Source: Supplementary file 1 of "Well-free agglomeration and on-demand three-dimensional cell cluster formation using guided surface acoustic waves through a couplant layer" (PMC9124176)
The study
The authors mount a lithium niobate surface acoustic wave (SAW) device, tilted at 23°, under an open 35 mm ultra-low-attachment petri dish. A droplet of Tween 20 (the couplant) carries the sound from the device tip into the dish, and they test what it does to suspended human embryonic kidney (HEK293) cells.

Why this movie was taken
It shows unattached cells in medium with the SAW device driven at 100 MHz and 92 mW (on-screen label). It is a view through a long-working-distance microscope with a 5X objective; no fluorescent marker is described for this view. Labels mark a HEK293 cell, the device tip indicator (cyan ellipse) and the couplant center (yellow-green ellipse). There is one panel; the opening is labelled real-time speed, with no clock visible. Scale bar 100 µm. Cell density is not given for this file. Later segments may use other settings or speeds, or a moved dish; this is unsure. The last frame is a QR code card.

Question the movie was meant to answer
Do the cells move when the SAW is on, and if so where, how fast and in what arrangement?

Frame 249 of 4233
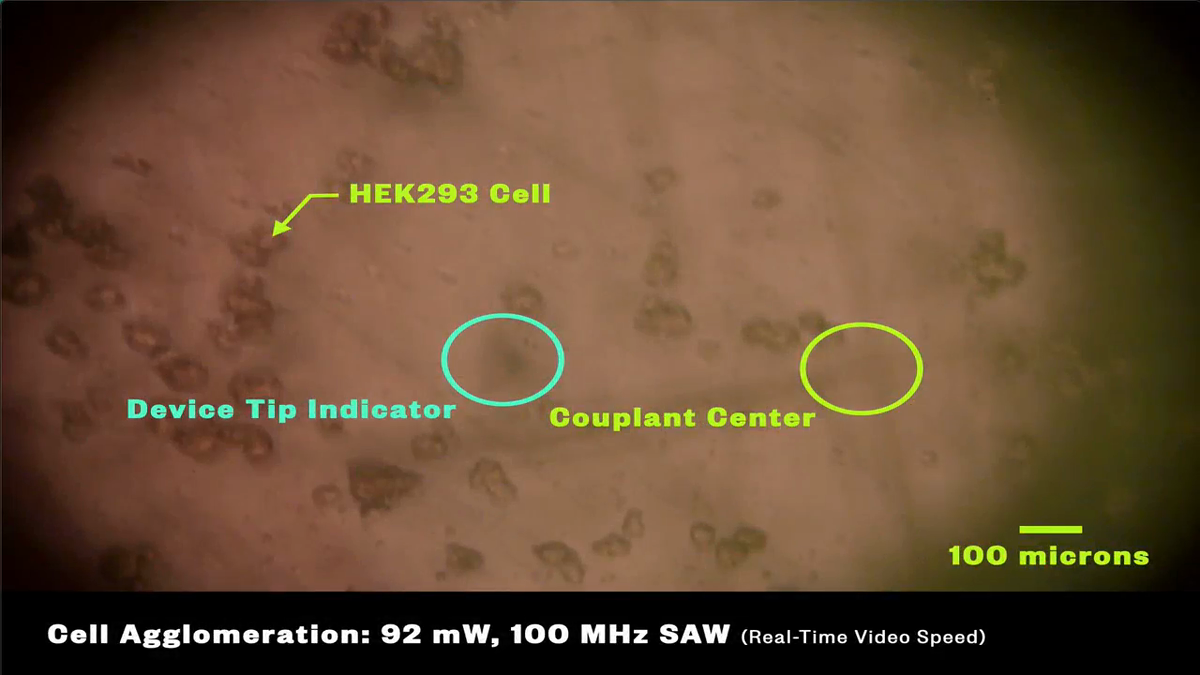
HEK293 cells are normally adherent: their integrins grip matrix proteins adsorbed to the dish, and the cells spread. An ultra-low-attachment surface resists that adsorption, so the cells stay loose, settling by gravity but free to be carried by fluid. When they touch, cadherins (HEK293 cells are known to express N-cadherin) can join them within minutes to hours. They have no swimming machinery, so rapid, coordinated travel would have to come from outside. The likely source is sound leaking through the couplant and dish floor into the medium, where its absorption drives acoustic streaming that drags the cells; direct radiation force could add to this. The experiment asks whether that push moves cells and gathers them.

Here the population is dispersed, with unstained, refractile single bodies, pairs and small irregular clumps lying mostly outside the tip and couplant marks, and no ring, line or central aggregate. Many bodies measure roughly 50 µm or more against the scale bar, whereas a rounded HEK293 cell is usually under 20 µm, so many are probably small clusters unless the bar is approximate. Some clumping therefore appears to be present already, perhaps from incomplete dissociation or earlier contact. One frame cannot show whether the cells are moving or whether the sound is already acting on them.

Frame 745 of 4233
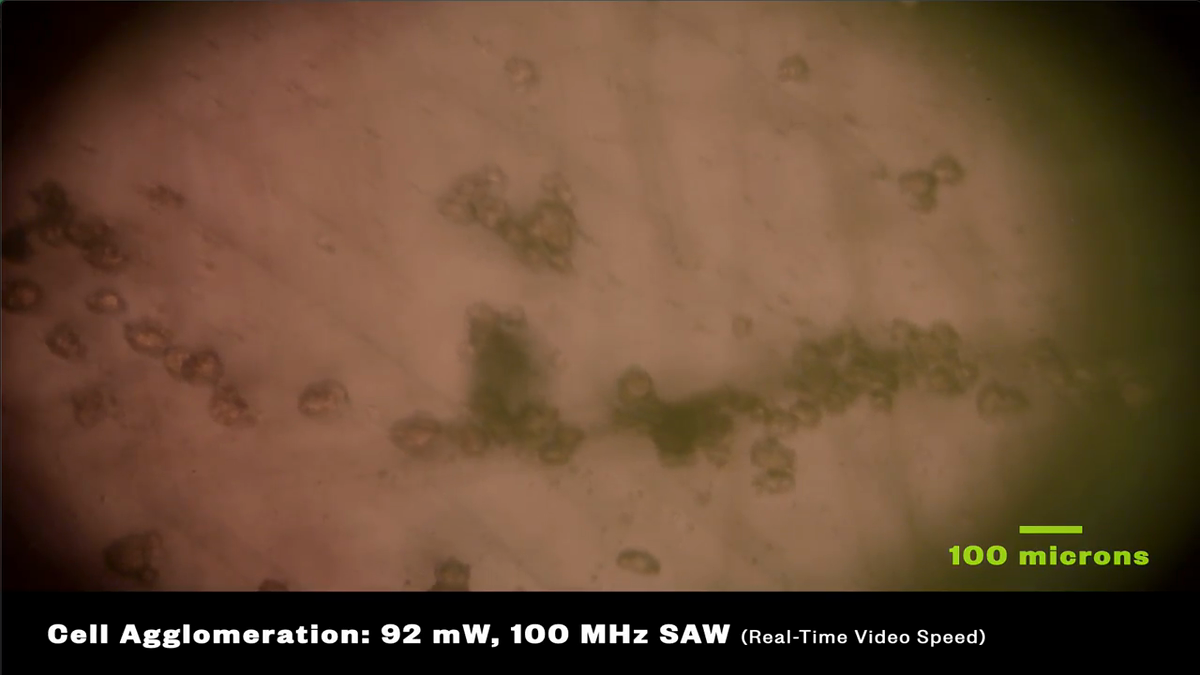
The loose HEK293 cells are now being swept together, at a speed only an outside force could give them. The opening view is a held frame, so its stillness says nothing, but once it runs the cells stay put for about two more seconds after the tip shadow darkens abruptly. That darkening suggests that the tip or its coupling changed, and the lag that the flow needed time to build. Clumps from above and below then converged on a band running from the tip toward and past the couplant center. A large lower clump travelled about 450 µm and an upper one about 300 µm, the latter speeding up as it approached. At an assumed 30 frames per second, they averaged roughly 40 and 25 µm/s.

Cells at the far left edge barely moved, which argues against simple dish drift. Converging acoustic streaming near the floor is the likely cause: if the fluid then turns upward, settled cells could be left behind along the band. Direct radiation force may contribute. The cells are now crowded in contact, but this is probably too quick for much cadherin bonding, so flow rather than adhesion may be holding them together.

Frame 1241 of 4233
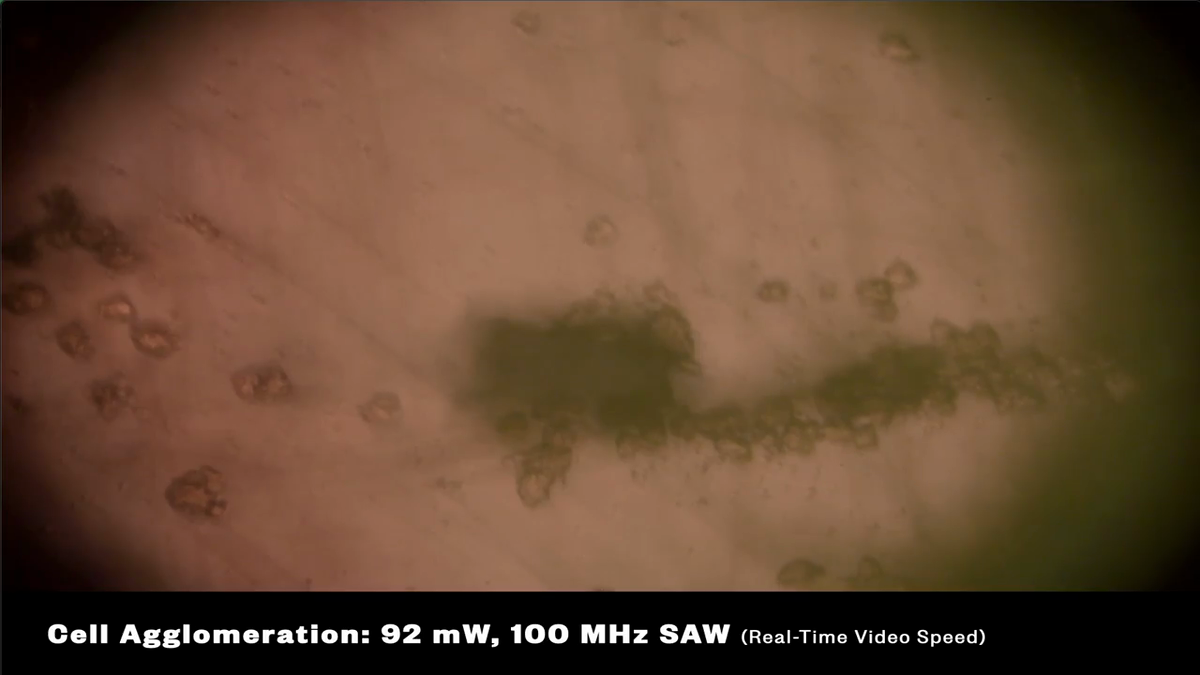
The HEK293 cells have gone from streaming to packing, and the separate clumps have become one nearly continuous chain. Early in the interval the dense clump in the band slid about 300 µm away from the tip, roughly 50 µm/s at an assumed 30 frames per second, so the flow also runs along the band. It then stopped while cells behind it closed the gap. A clump from below docked against the chain and stayed, and the upper clump advanced, then halted at the edge of the tip's shadow.

Isolated cells from above and from the tip side still drift in, more slowly, so flow continues but has probably weakened. The shadow widened late, after the fastest motion; its blur suggests wetting or movement of the tip beneath the dish rather than accumulated cells, perhaps altering sound delivery. Stalling could also mean the chain sits where inward drag balances, or that packed cells block one another. Sustained contact now gives cadherins a chance to bind, but bonding remains untested.

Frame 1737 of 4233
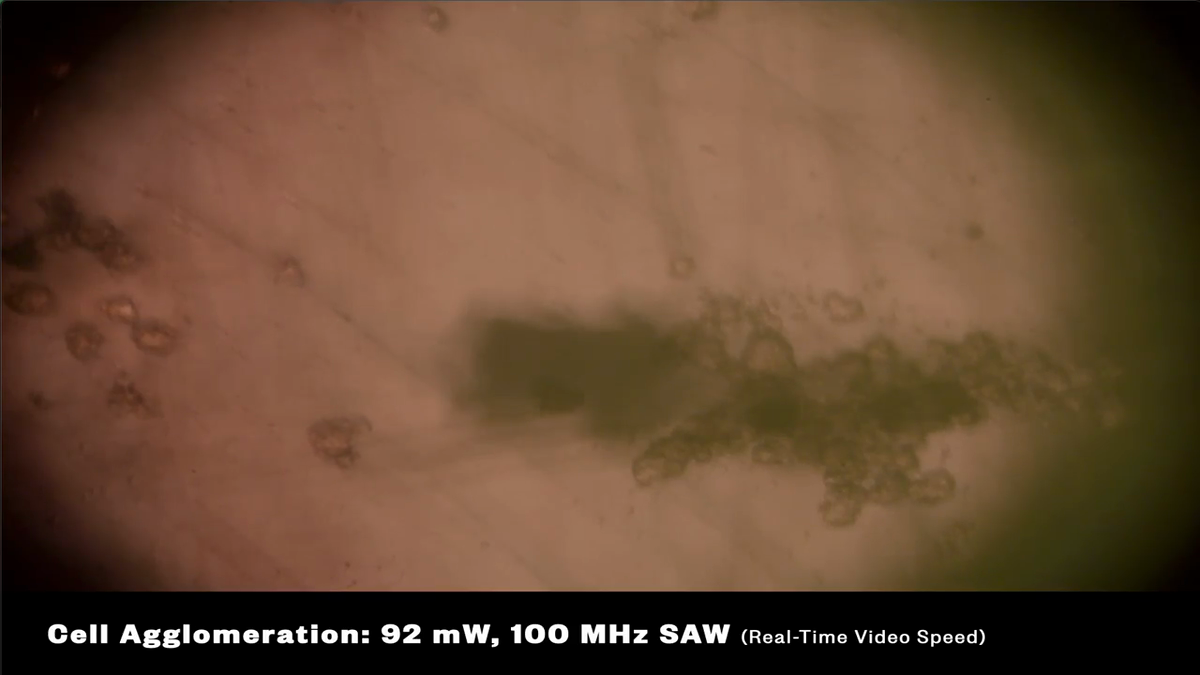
The chain of HEK293 cells has thickened into a broad, branched aggregate in one burst and then nearly frozen, while the flow keeps delivering cells. By about a third of the interval, the chain's tip-side end and the upper clump had slid away from the tip onto the rest, so the upper clump's earlier halt was only temporary. A multicellular clump from below docked at the same time. Part of the shadow's lower edge then lightened, so overlying cells probably contributed to its darkness, contrary to my last note.

Afterwards the outline barely changed, yet single cells and small clumps from above and from the tip side kept moving inward; one from above slowed and almost stopped just outside the aggregate. Streaming therefore probably persists, with packed cells resisting further displacement or sitting where drag nearly balances. The far-left cells still hardly move, suggesting a limited capture zone. The aggregate has not rounded up; cadherin- and actomyosin-driven compaction typically takes hours.

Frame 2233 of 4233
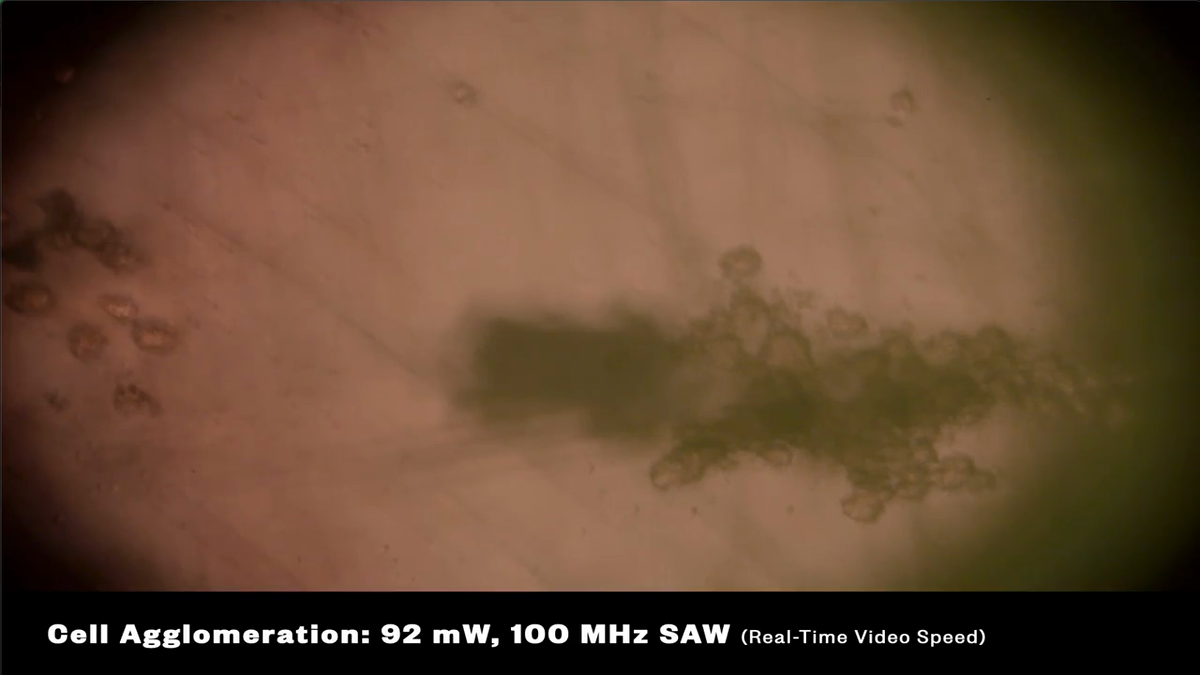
The sound-driven flow is still feeding the aggregate, which now grows by adding small HEK293 clumps at its edges. The clump on the tip side was drawn across the tip's shadow and seems to have joined the lower margin. As it arrived, the aggregate shifted slightly away from the tip, its lower lobes largely keeping their arrangement, while the far-left cells stayed put. That suggests mechanical coupling, through packing or early adhesion, although shared drag could move them together too.

A clump from above crept in, sped up several-fold, then slowed on reaching the upper edge, as expected if inflow strengthens near the source and weakens against packed cells. Cells farther above still approach slowly, so capture extends well beyond the aggregate there. The cell I described as nearly stalled just outside has since docked, so its pause was temporary. The ragged, unrounded outline still shows gathering rather than compaction into a spheroid.

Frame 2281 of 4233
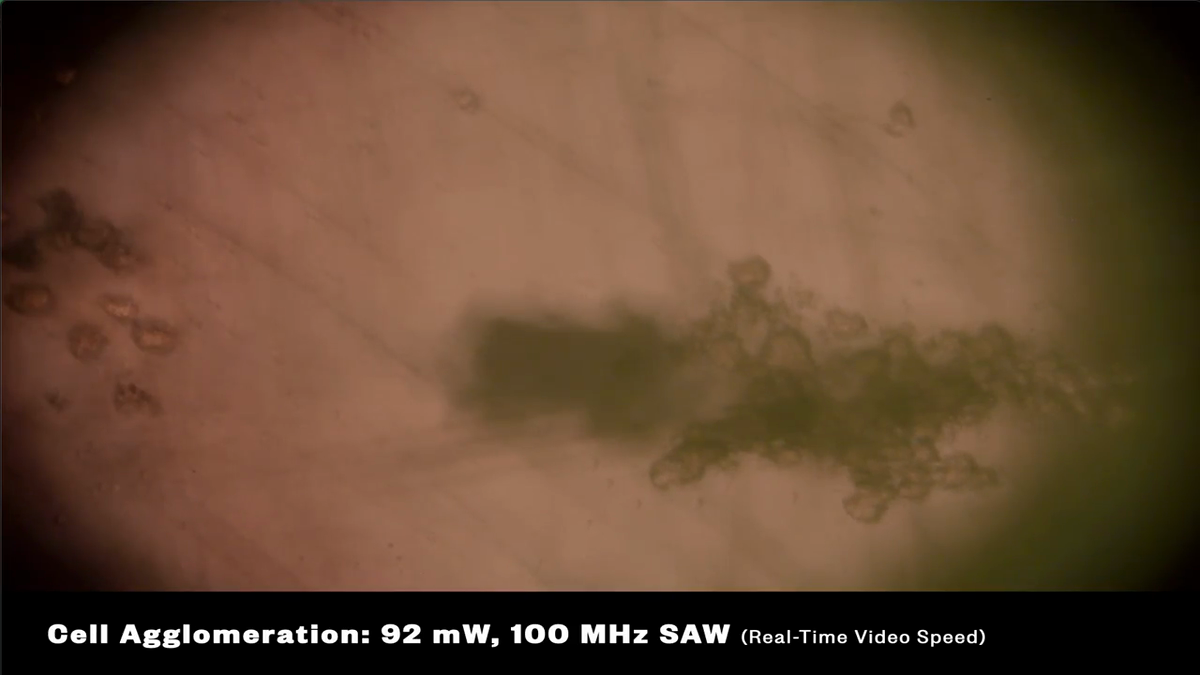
The newest HEK293 clump at the aggregate's upper edge is settling against the cells beneath it while the rest of the aggregate holds still. It first moved inward, then nearly stopped in that direction and edged sideways, away from the tip, by a fraction of its own width. The cells just below barely shifted, so it is probably sliding or pivoting over them: packing blocks further inward travel, while the flow component along the band still pushes it. Such yielding suggests that this contact is not yet firmly fixed, although an adhesive contact can also pivot.

The isolated cells farther above moved toward the aggregate by similarly small distances, while the far-left cells stayed put. Streaming therefore probably continues, and the still aggregate reflects resistance or balanced drag rather than absent flow. This interval is under two seconds at an assumed 30 frames per second, too short to test active compaction.

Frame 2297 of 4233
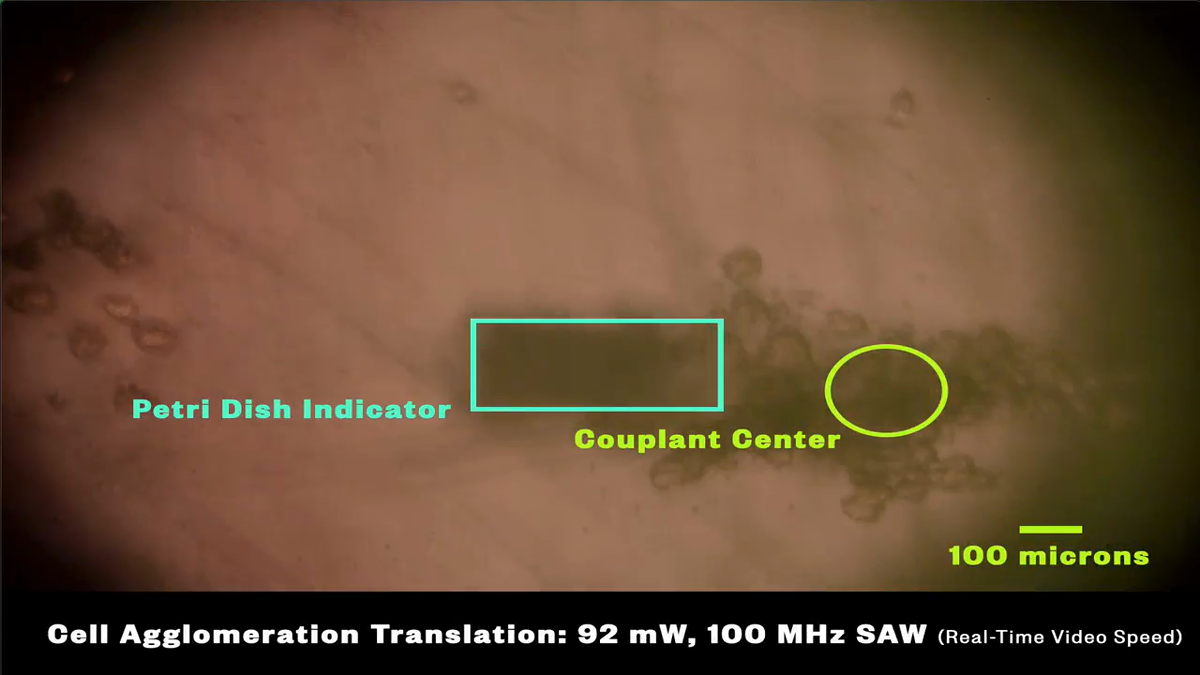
The HEK293 aggregate has kept its branched, unrounded form across a cut to a new segment that replays the end of the last one. The loose cells above, and the clump on the upper edge, lie slightly farther out than before, back along their earlier paths, while the aggregate and far-left cells match. This view matches one from a second or two earlier in the previous segment (assuming 30 frames per second), so the flow did not reverse and no new growth, compaction or dispersal has occurred.

The dark patch is now labelled a petri dish indicator, so my earlier reading of it as the tip's shadow, and of its changes as tip or coupling changes, is doubtful. The aggregate extends from beside this mark across and beyond the couplant center, consistent with gathering near the sound's entry point. The "translation" title suggests a test of whether cells follow the source or travel with the dish, but neither has visibly shifted yet.

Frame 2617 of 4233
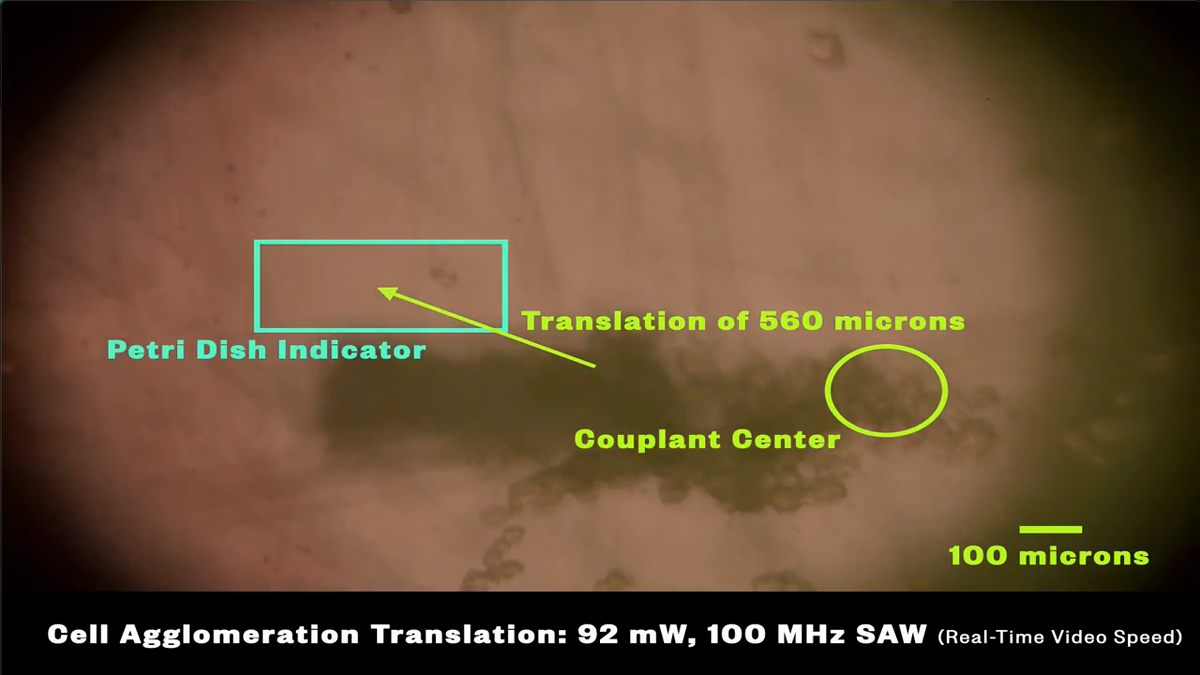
The HEK293 aggregate is being carried along by the dish, away from the sound source that gathered it. Until late in the interval it held its place while inflow continued. One loose cell from above sped up several-fold as it approached, and a string of clumps from below reached the lower lobe at roughly 50 µm/s (assuming 30 frames per second), so strong streaming persisted and was not simply fading.

Then the dish moved. Its surface scratches, the far-left cells, the dark patch and the aggregate shifted together by roughly 250 µm on the scale bar, most of it within about two seconds. Cells near and far from the patch kept pace with the scratches, so settled cells ride with the floor during a displacement this fast, and streaming neither holds them back nor visibly stretches the loose packing. A remote part of the aggregate still overlaps the couplant center because the mass is long. No re-centring has happened yet. The relocated box holds no dark patch, so it may mark a destination; its labelled 560 µm also exceeds the bar's estimate, leaving absolute speeds uncertain.

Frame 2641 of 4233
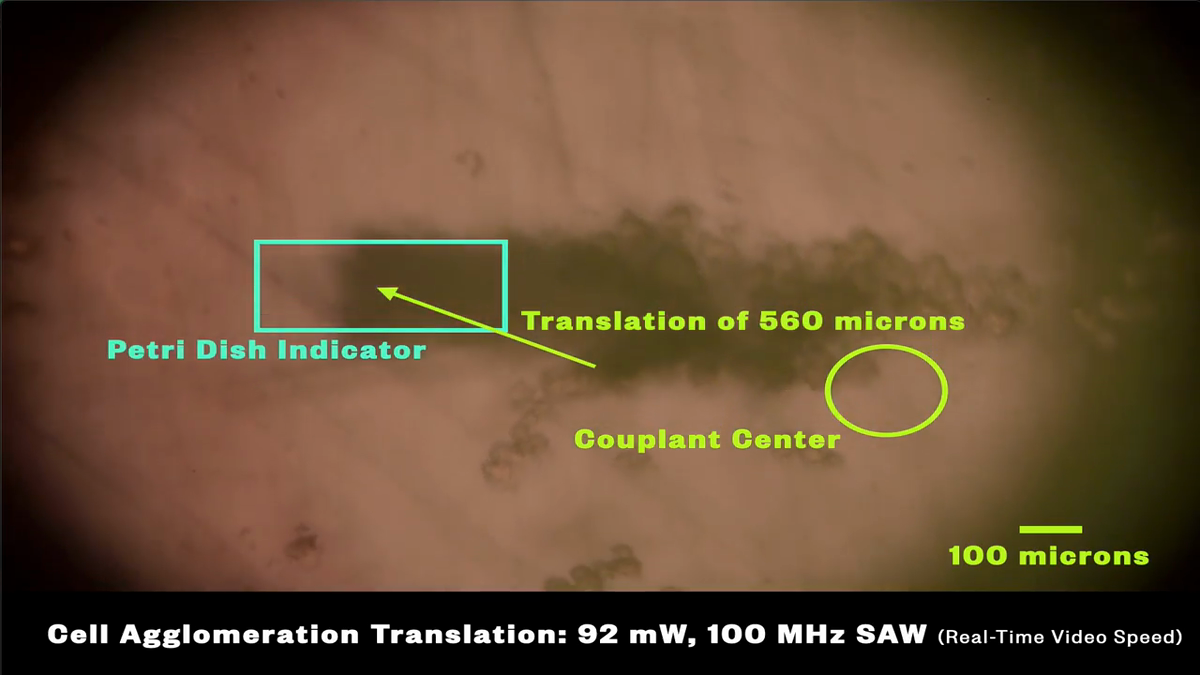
The HEK293 aggregate continues to be carried bodily by the dish. The aggregate, its trailing string of cells, the loose cells on both sides and the dark patch all shifted together by roughly 150–170 µm, across the line of the first displacement and in two quick steps with a slower stretch between them. The steps reached roughly 150–250 µm/s (assuming 30 frames per second), several times the earlier streaming, as expected of a jerky dish displacement.

The couplant-side cells moved with the rest and left the marked couplant center. Settled cells probably ride on the floor and the fluid just above it, while packing and perhaps early adhesion preserve the branched shape; shared motion alone does not demonstrate bonding. The marked center is drawn on, so the source's actual position is unverified. No return toward it is visible yet, and under a second is too short to expect much.

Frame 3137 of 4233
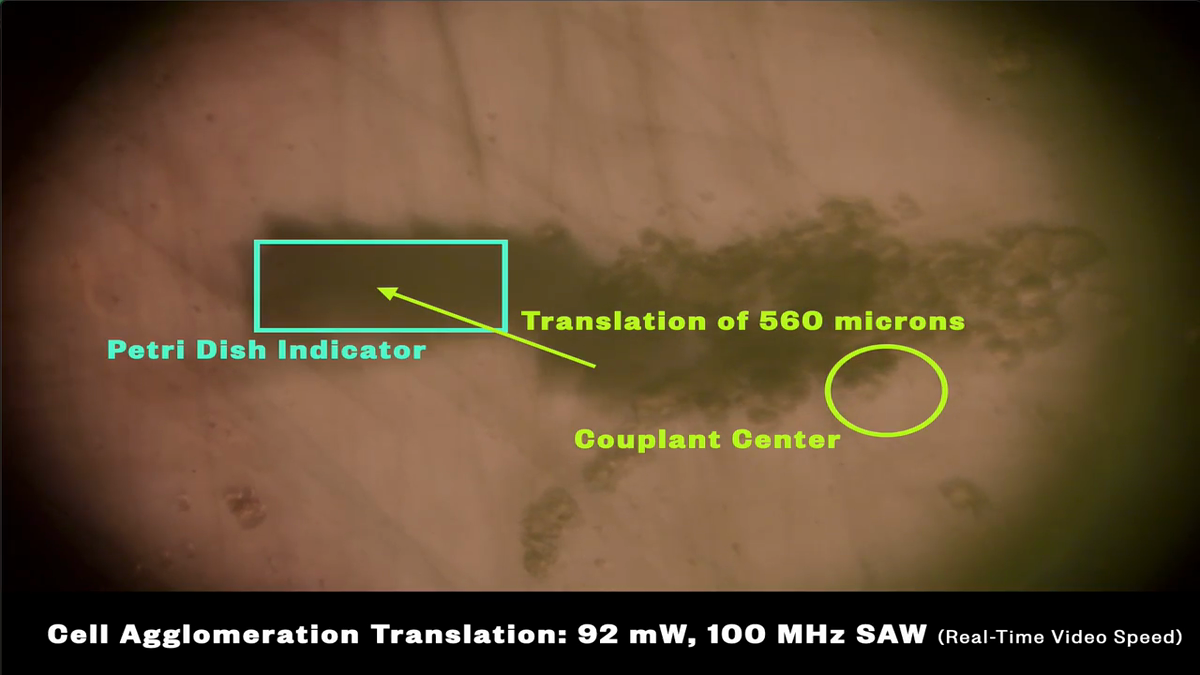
After the dish stops, the flow begins returning the HEK293 aggregate toward the sound source. The dish completes its displacement early, its indicator filling the target box. For the next four to five seconds (assuming 30 frames per second) the aggregate and the loose clumps below it all lie almost still, so inflow had probably lapsed with the move rather than the aggregate resisting it. Then both start together. Over about ten seconds the end of the aggregate next to the indicator slides roughly 150 µm away along the long axis and the far end about 60 µm, so the mass shortens as it travels at 10–15 µm/s. The indicator stays fixed and a notch opens as the cells leave it. My earlier view that the aggregate simply rides with the dish therefore holds only for the fast displacement: these cells can slip on the low-attachment floor.

Clumps below the aggregate rise and dock, one of them at the marked center, while others draw into a string leading to its underside. This growth accounts for part of the new outline. The branched mass reshapes but stays together, suggesting cohesion through packing, shared inflow or early adhesion. Re-centring remains incomplete, with much of the mass still above the marked center.

